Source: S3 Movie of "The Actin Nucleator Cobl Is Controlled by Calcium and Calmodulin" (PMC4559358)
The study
The authors ask how Cobl, a protein that starts new actin filaments, is regulated in developing neurons while dendrites form and branch. They use live imaging, binding assays, inhibitors and mutants.

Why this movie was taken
To follow Cobl and calmodulin (CaM) together in living cells. It shows a dendrite section of a cultured primary rat hippocampal neuron, transfected at day 6 in vitro with GFP-Cobl and mCherry-CaM and imaged at day 7; no drug treatment is mentioned. Single panel, two channels merged: GFP-Cobl should be green and mCherry-CaM red, with overlap yellow to orange (colours inferred from the tags). Spinning disc 3-D time-lapse (stacks of 7-17 planes, 0.31 µm apart), about 10 s between frames; 25 frames, printed clock 0:00 to 3:58 (min:s). Scale bar 0.8 µm. The rainbow bar at lower right is labelled Time; it does not appear to code signal intensity.

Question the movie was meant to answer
How are Cobl and calmodulin distributed along the dendrite over time, and how do the two signals relate to each other and to any changes in dendrite shape?

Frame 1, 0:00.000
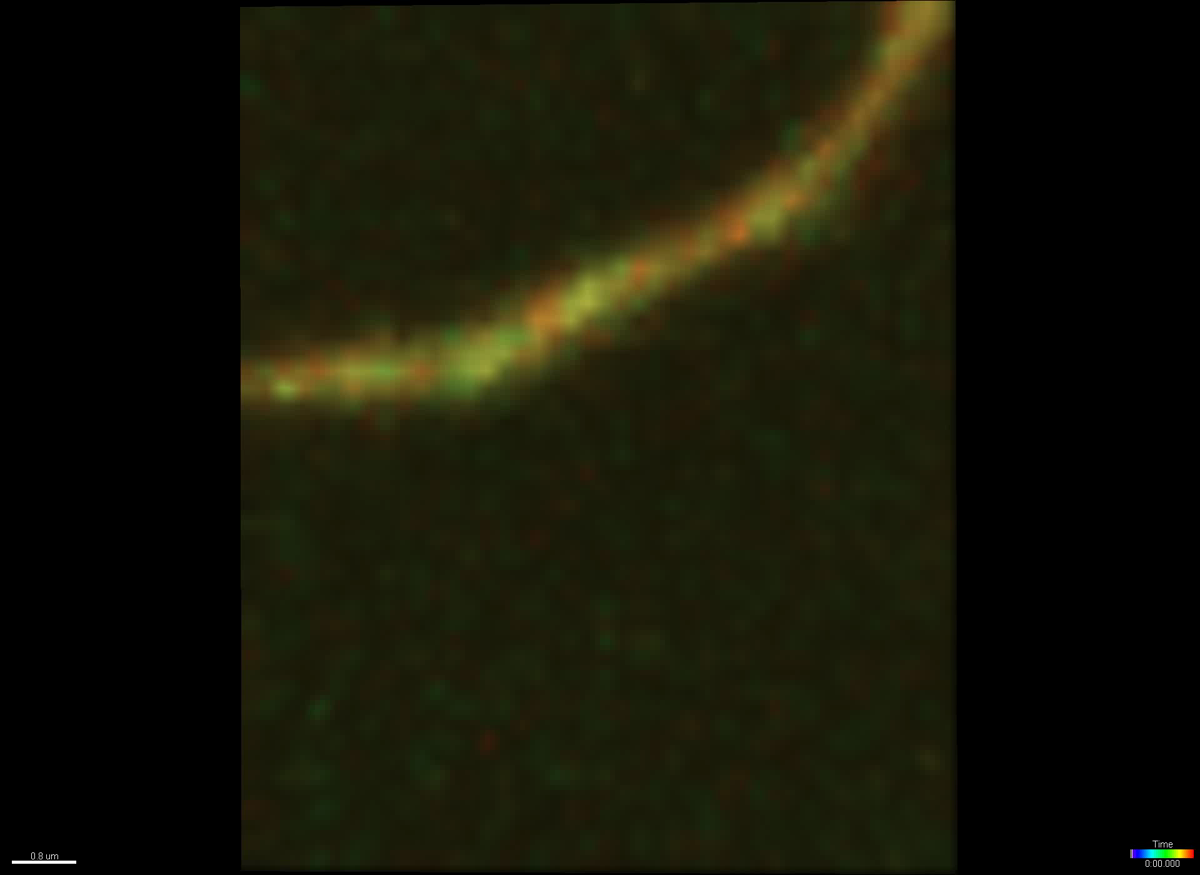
A young hippocampal neuron, one week in culture, is still building its dendritic tree, and this is a stretch of one thin dendrite, roughly 10 µm long. Its shaft is held up by microtubules, while new side branches are pushed out from the membrane by actin filaments. Cobl starts such filaments: its WH2 domains bind actin monomers and bring them together into a seed. Calmodulin is a small, abundant calcium sensor that changes shape when it binds calcium and then docks onto target proteins, so it could tell Cobl where and when to act. Filming GFP-Cobl with mCherry-CaM asks whether the two gather at the same places, and whether such gathering comes before a change in shape. Neither tag reports calcium itself or actin assembly.

At the start the dendrite is smooth and unbranched, with no clear protrusion. Both proteins fill the whole shaft, as expected if much of each is spread through the cytoplasm. The mix is uneven: Cobl and calmodulin are strong together in a few short segments, notably mid-shaft and at the gentle bend, while small neighbouring patches are richer in calmodulin. These could be early assembly sites, but slightly thicker shaft or noise in a dim signal would look similar, so persistence over the next frames will matter.

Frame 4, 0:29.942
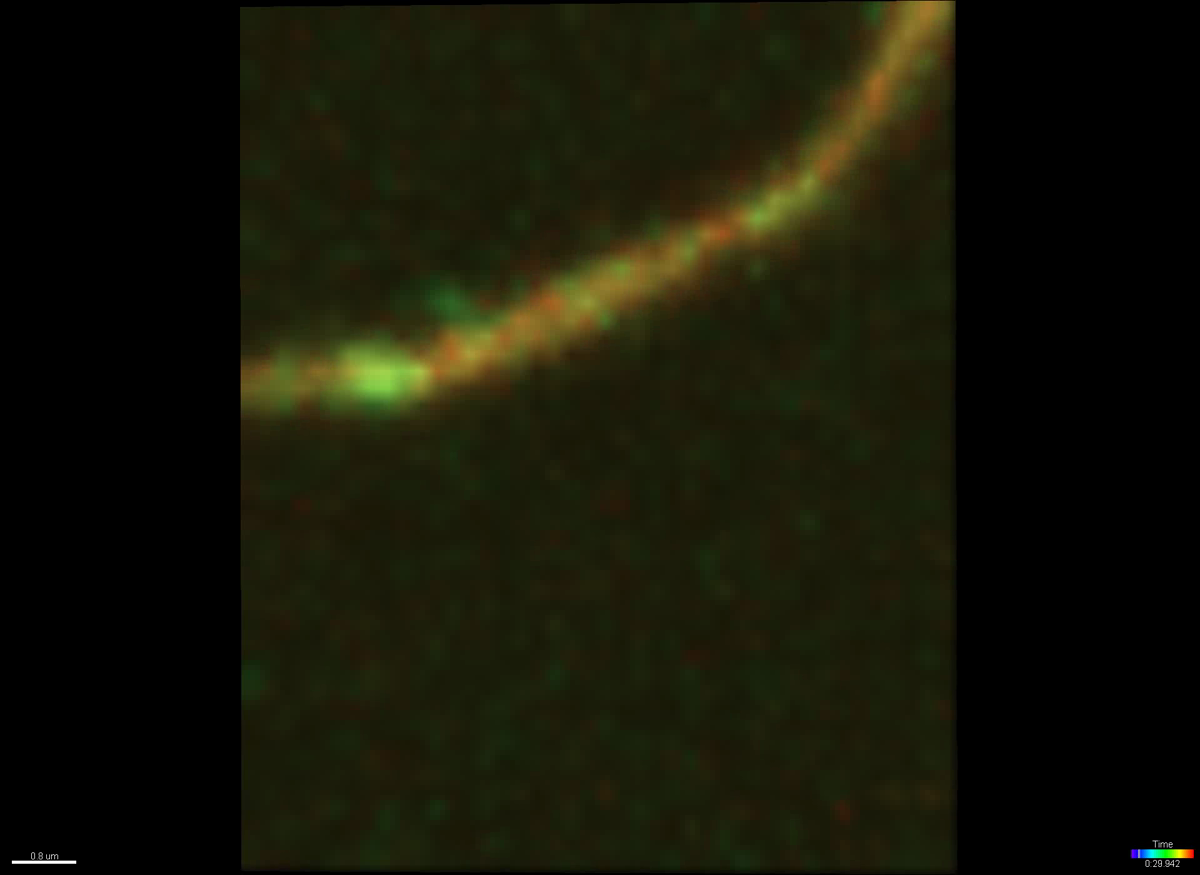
Cobl is gathering at one spot in the dendrite, just beside the bend, within about 30 s. Patches of Cobl first appear on both sides of the bend, then the signal concentrates in a single focus just under 1 µm long, about twice as strong as in the neighbouring shaft and the brightest in this stretch. That is too fast for new synthesis, so existing Cobl is probably being captured from the cytoplasm, perhaps at the membrane. Calmodulin is present in the focus but rises by no more than about 10%. A simple swelling of the shaft should have raised both together, so local Cobl recruitment fits better. The mid-shaft patch noted earlier loses its sharp spots, but a broad stretch there stays slightly raised in both proteins, so it is probably a slightly thicker piece of shaft rather than an assembly site.

About 1 µm from the focus, at the edge of the shaft, a faint, Cobl-rich bump now sticks out with little calmodulin. It could be a young actin-driven protrusion, but it appears only in this last frame and is dim. If it is real, it emerged beside the focus rather than from it.

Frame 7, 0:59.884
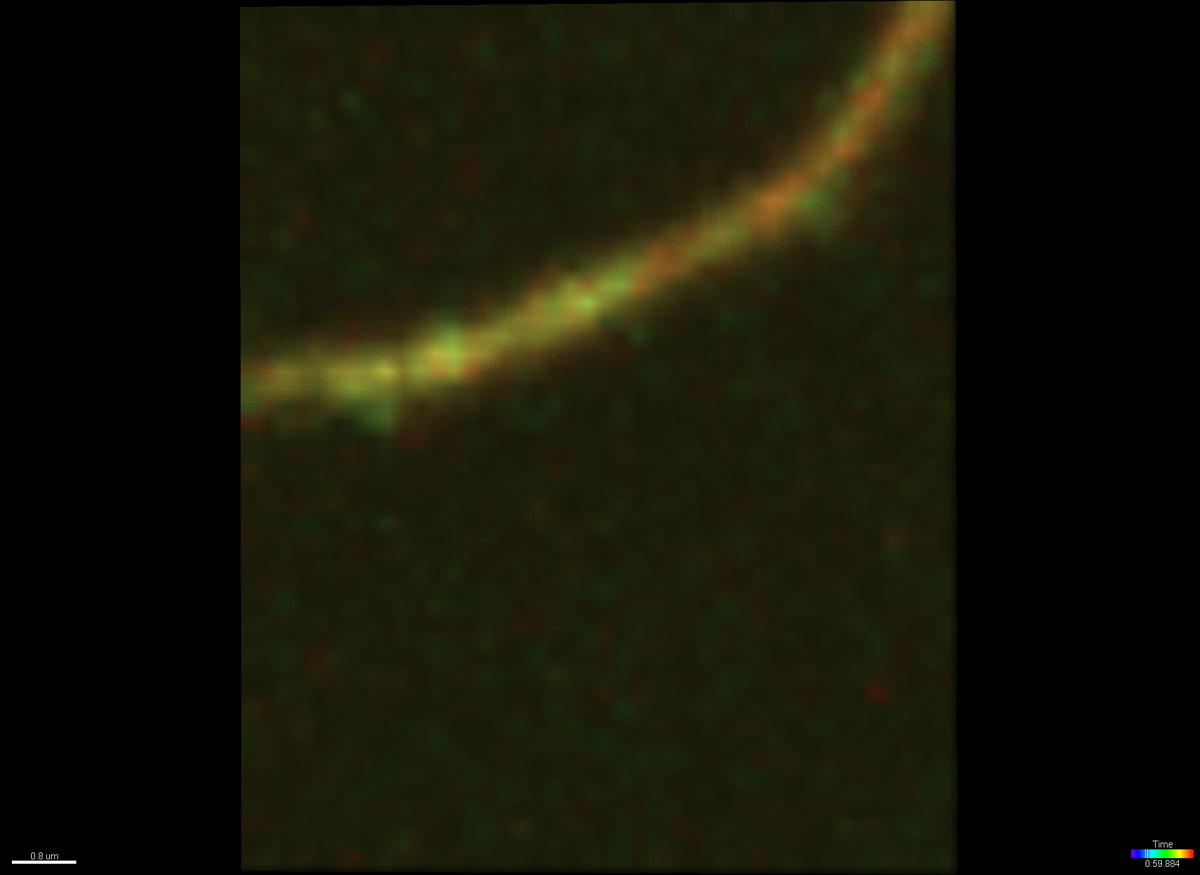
The dendrite now pushes out a small bulge where Cobl had gathered, while the focus itself disperses. Ten seconds after Cobl first concentrates, and while it is still near its peak, calmodulin rises in the focus too, to nearly half again the level of the shaft on either side, and it is still raised at 0:50. By 0:50 the Cobl focus has dimmed, with a hint of a bump at its edge, and by 1:00 a Cobl-rich bulge about 0.4 µm long stands out there, with less calmodulin than the shaft. This order, Cobl first, calmodulin next, bulge last, would fit calmodulin acting on Cobl already in place, with new actin filaments then pushing the membrane. Calcium and actin are unseen, however, and the calmodulin rise spans only two frames.

The earlier bump on the opposite edge is gone within 10 s, so it was a failed protrusion or noise. Cobl and calmodulin now share a milder patch in the shaft below that site, both raised by about a third. A second faint, Cobl-rich bump appears at the sharper bend farther along; whether either bump lasts will show if these are real branch starts.

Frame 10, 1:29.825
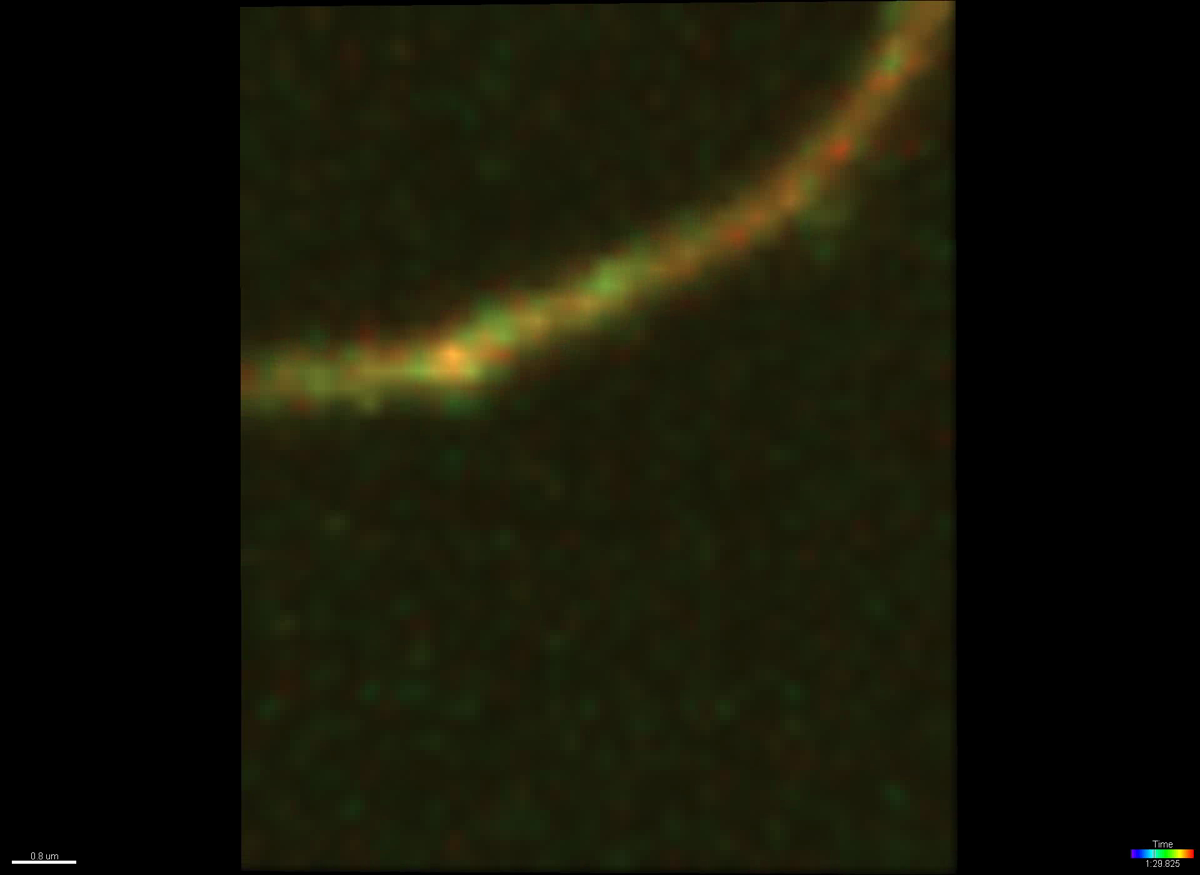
A second Cobl focus forms in the dendrite, a little under 1 µm along the shaft from the first, and calmodulin again peaks late. The mild shared patch at the bend becomes strongly Cobl-rich by 1:10 and more so at 1:20, reaching almost twice the level of the neighbouring shaft, with no further gain in calmodulin. By 1:30 calmodulin has jumped there by about two thirds above its surroundings, while Cobl remains but no longer dominates. Swelling alone would raise both together, so Cobl is probably captured first and more calmodulin then joins it, perhaps after a local calcium rise, which is not reported here. The order is less clean than at the first site, because some calmodulin was already enriched with Cobl when the patch appeared; it is the peaks that are separated by about 10 s.

The earlier bulge collapsed by 1:10, so it was not a stable branch start; only a tiny nub lies near its site at 1:30. A faint Cobl-rich fringe now edges the new focus, which may be where the membrane pushes out next. The bump at the sharper bend fades and reappears, still unresolved.

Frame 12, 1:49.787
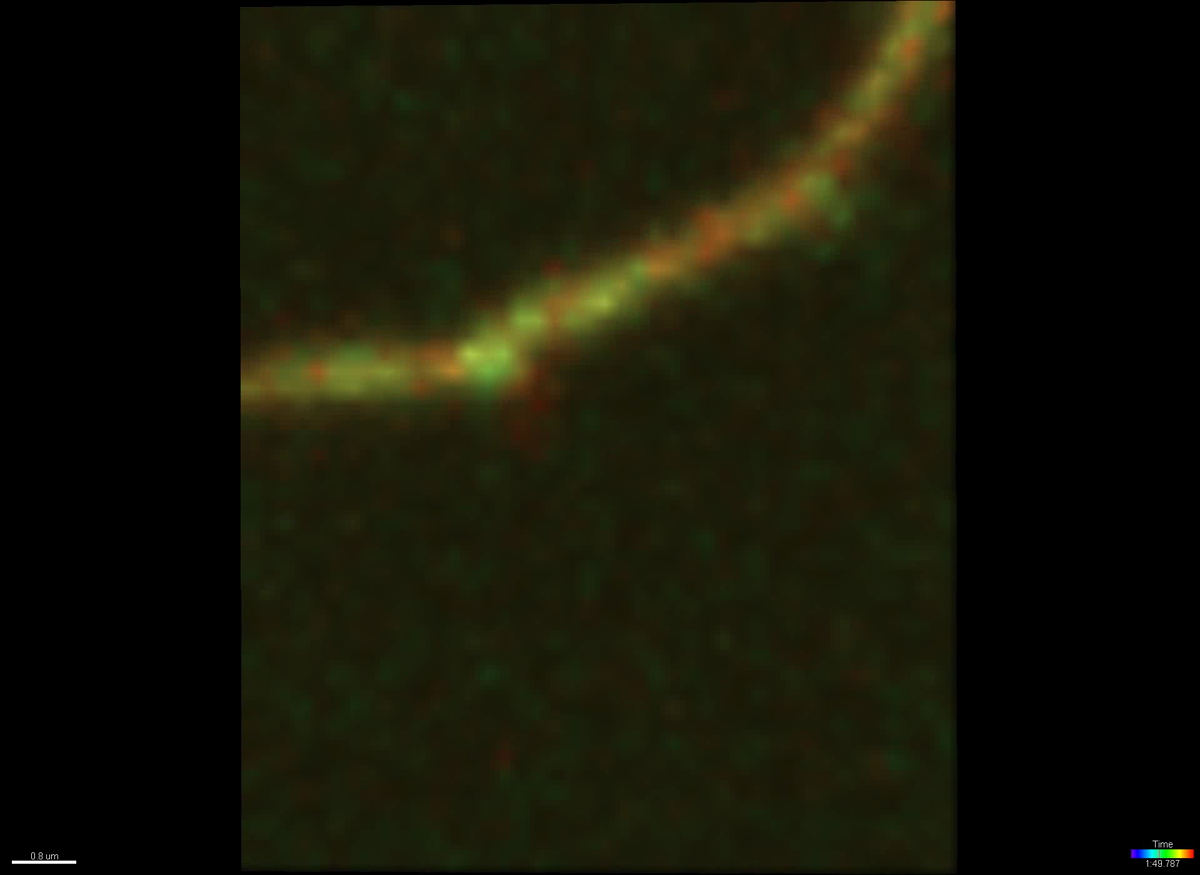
The dendrite pushes out a thin protrusion from the second Cobl focus, within 10 s of the calmodulin peak there. By 1:40 the Cobl-rich fringe has become a stub, with a faint tip carrying both proteins nearly 1 µm from the shaft. This repeats the order of Cobl, calmodulin, then protrusion, and is consistent with calcium-calmodulin switching on Cobl already at the membrane, so that new actin filaments push it outward. The membrane's pushing force is inferred, since actin is not labelled.

By 1:50 the proteins have separated: Cobl is concentrated again in the shaft at the base, while the faint process holds mainly calmodulin. Cobl may thus seed filaments at the base and be left behind as they grow, although movement between the two channel exposures could exaggerate the split. The process has also shifted along the shaft, so it may be swinging or have been replaced.

The bump at the sharper bend now persists in consecutive frames, making noise less likely, but it has not lengthened.

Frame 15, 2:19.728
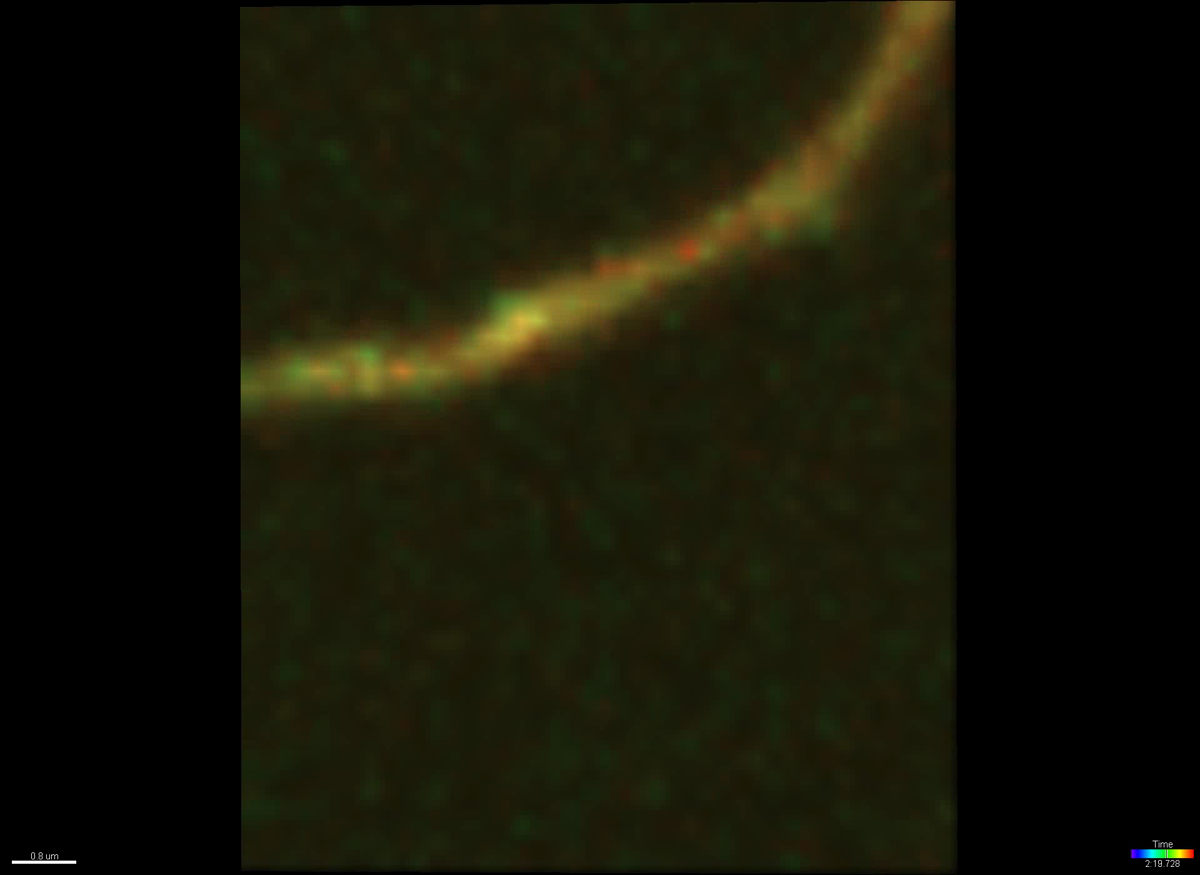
The dendrite withdraws its thin process within about 20 s and starts a third round of Cobl gathering nearby. At 2:00 the process is still there, somewhat shorter, and mainly holds calmodulin, so the split from Cobl lasts two frames and is less likely to come from the gap between channel exposures. The Cobl focus at its base has meanwhile dispersed. By 2:10 the process is gone; its filaments were probably taken apart or never stabilised by microtubules, though neither is labelled.

A new Cobl focus stands at 2:10 slightly farther along the shaft, with little extra calmodulin, and by 2:20 calmodulin is nearly half again as strong there as in the shaft around it. The Cobl peak again leads the calmodulin peak by about 10 s, as at the two earlier sites, which supports calmodulin joining Cobl already in place. The focus also moves about 0.3 µm farther along as calmodulin joins. A Cobl-rich fringe now lines the opposite edge from the lost process, a possible next protrusion site.

At the sharper bend, the bump briefly lengthens into a stub at 2:00, then shortens again but persists.

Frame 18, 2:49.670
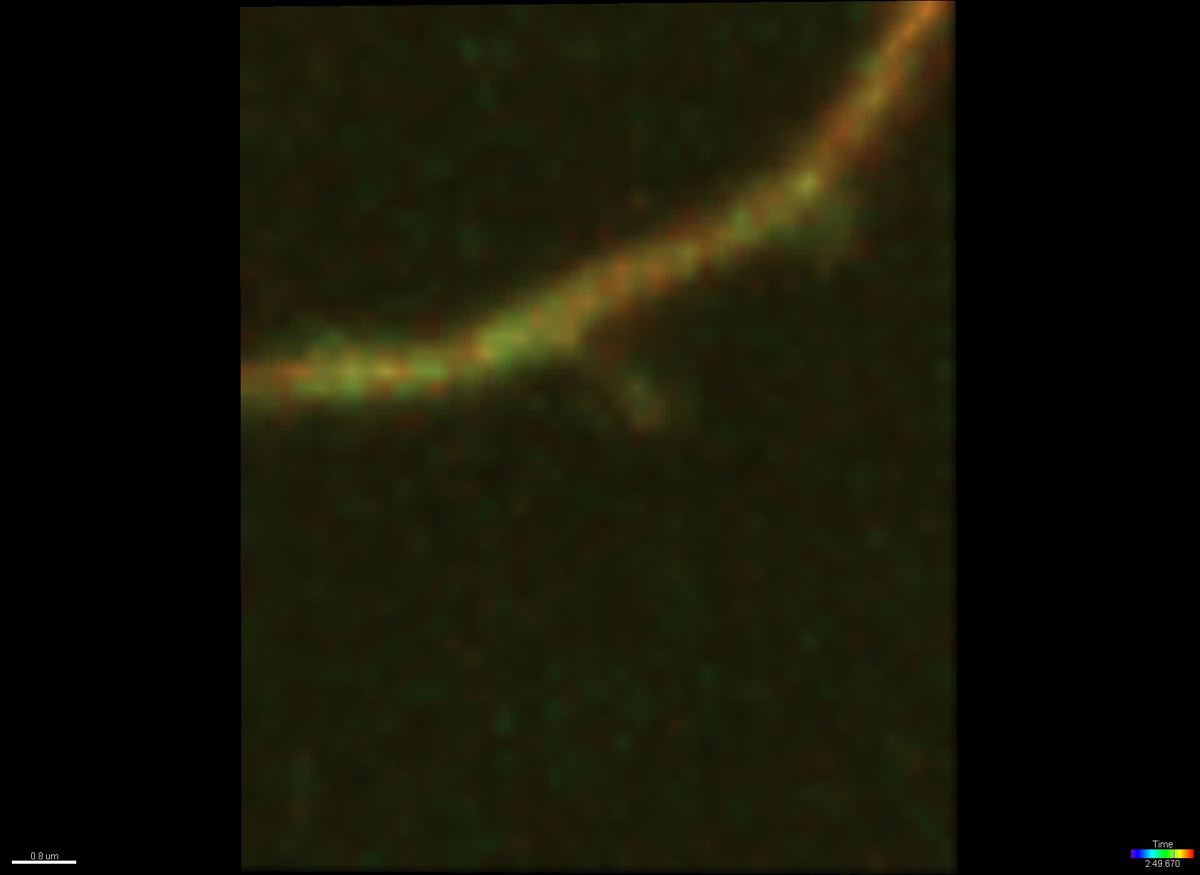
The dendrite pushes out a new thin process just beyond the third Cobl-calmodulin site, again after the two proteins overlap. By 2:30 Cobl has concentrated along one edge of the shaft, with a calmodulin-rich patch beside it and a small Cobl-rich nub at its far end. By 2:40 a process about 1.4 µm long stands at the nub, some 0.6-0.7 µm along the shaft from the middle of the focus, and the focus itself has dispersed. Growth of over 1 µm in roughly 10 s (at least 0.1 µm/s) is what a fast filopodium would need, so filament assembly is a likely motor, though actin is unseen.

The process grows on the same side as the withdrawn one; the opposite-edge fringe I flagged came to nothing. Its tip is Cobl-rich at 2:40, so Cobl is not simply left at the base, as I suggested earlier. By 2:50 the process has stopped lengthening, its tip holds relatively more calmodulin, and Cobl is gathering in the shaft near the base.

At the sharper bend, the persistent bump grows broader and longer, still Cobl-rich.

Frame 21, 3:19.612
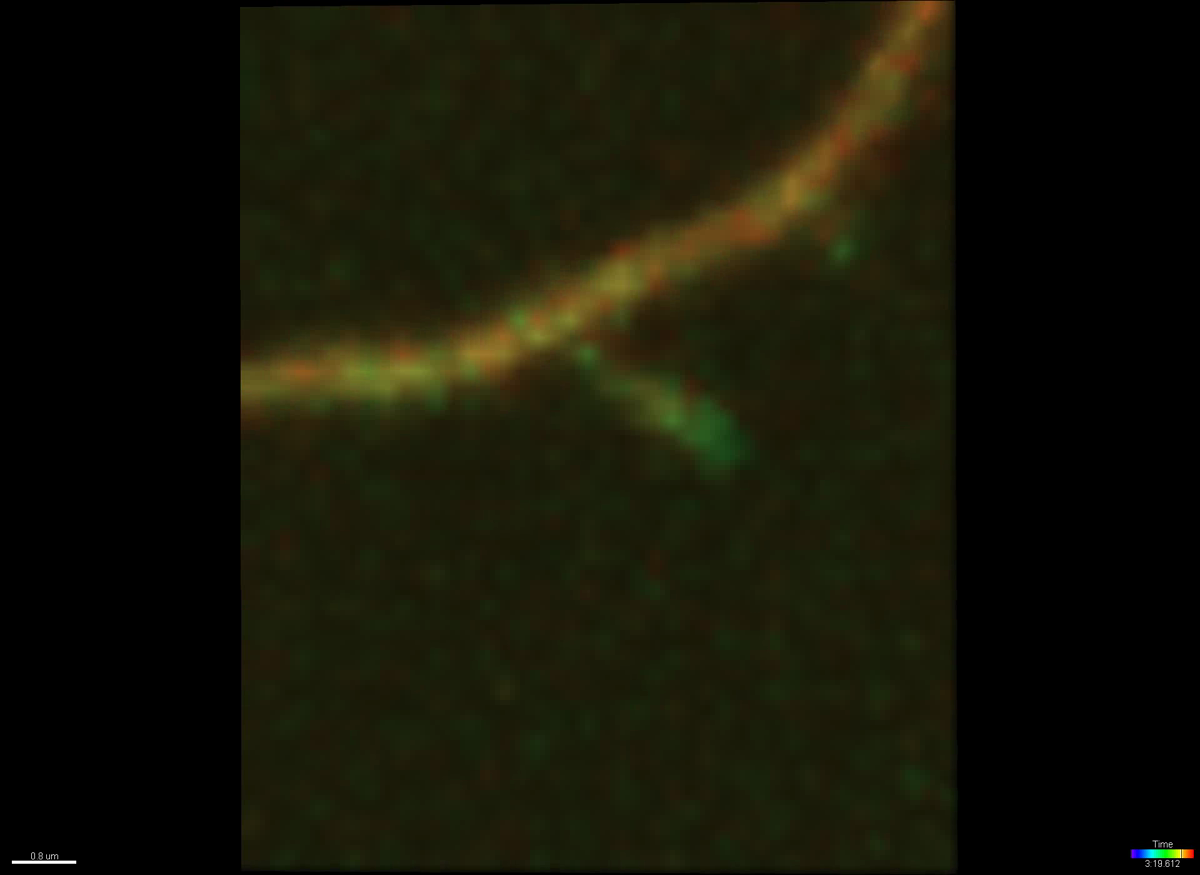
The dendrite keeps this process, which stalls at about 1.5 µm until 3:10 and then lengthens by about 0.7 µm in the last 10 s. Net assembly of actin filaments is the likely motor, though actin is unlabelled. Having lasted 40 s, it is now the longest process here, but may still be a filopodium rather than a branch.

During the stall, the Cobl gathering in the shaft becomes a compact focus about 1.2 µm from the base. It lasts from 3:00 to 3:10 and is gone by 3:20, when Cobl fills the tip with little calmodulin. Cobl could have moved into the process, but no transfer is visible. Nothing grows out at the focus itself. Cobl there is as strong as at the third site, yet calmodulin rises only by about a quarter, against half or more at the three earlier sites that were followed by outgrowth. A Cobl focus alone may therefore not be enough, although a single case with a modest difference is weak evidence.

The tip was calmodulin-rich at 3:00, so its composition alternates; movement between channel exposures could contribute. At the sharper bend, the bump thins to a faint stub with a Cobl-rich tip.

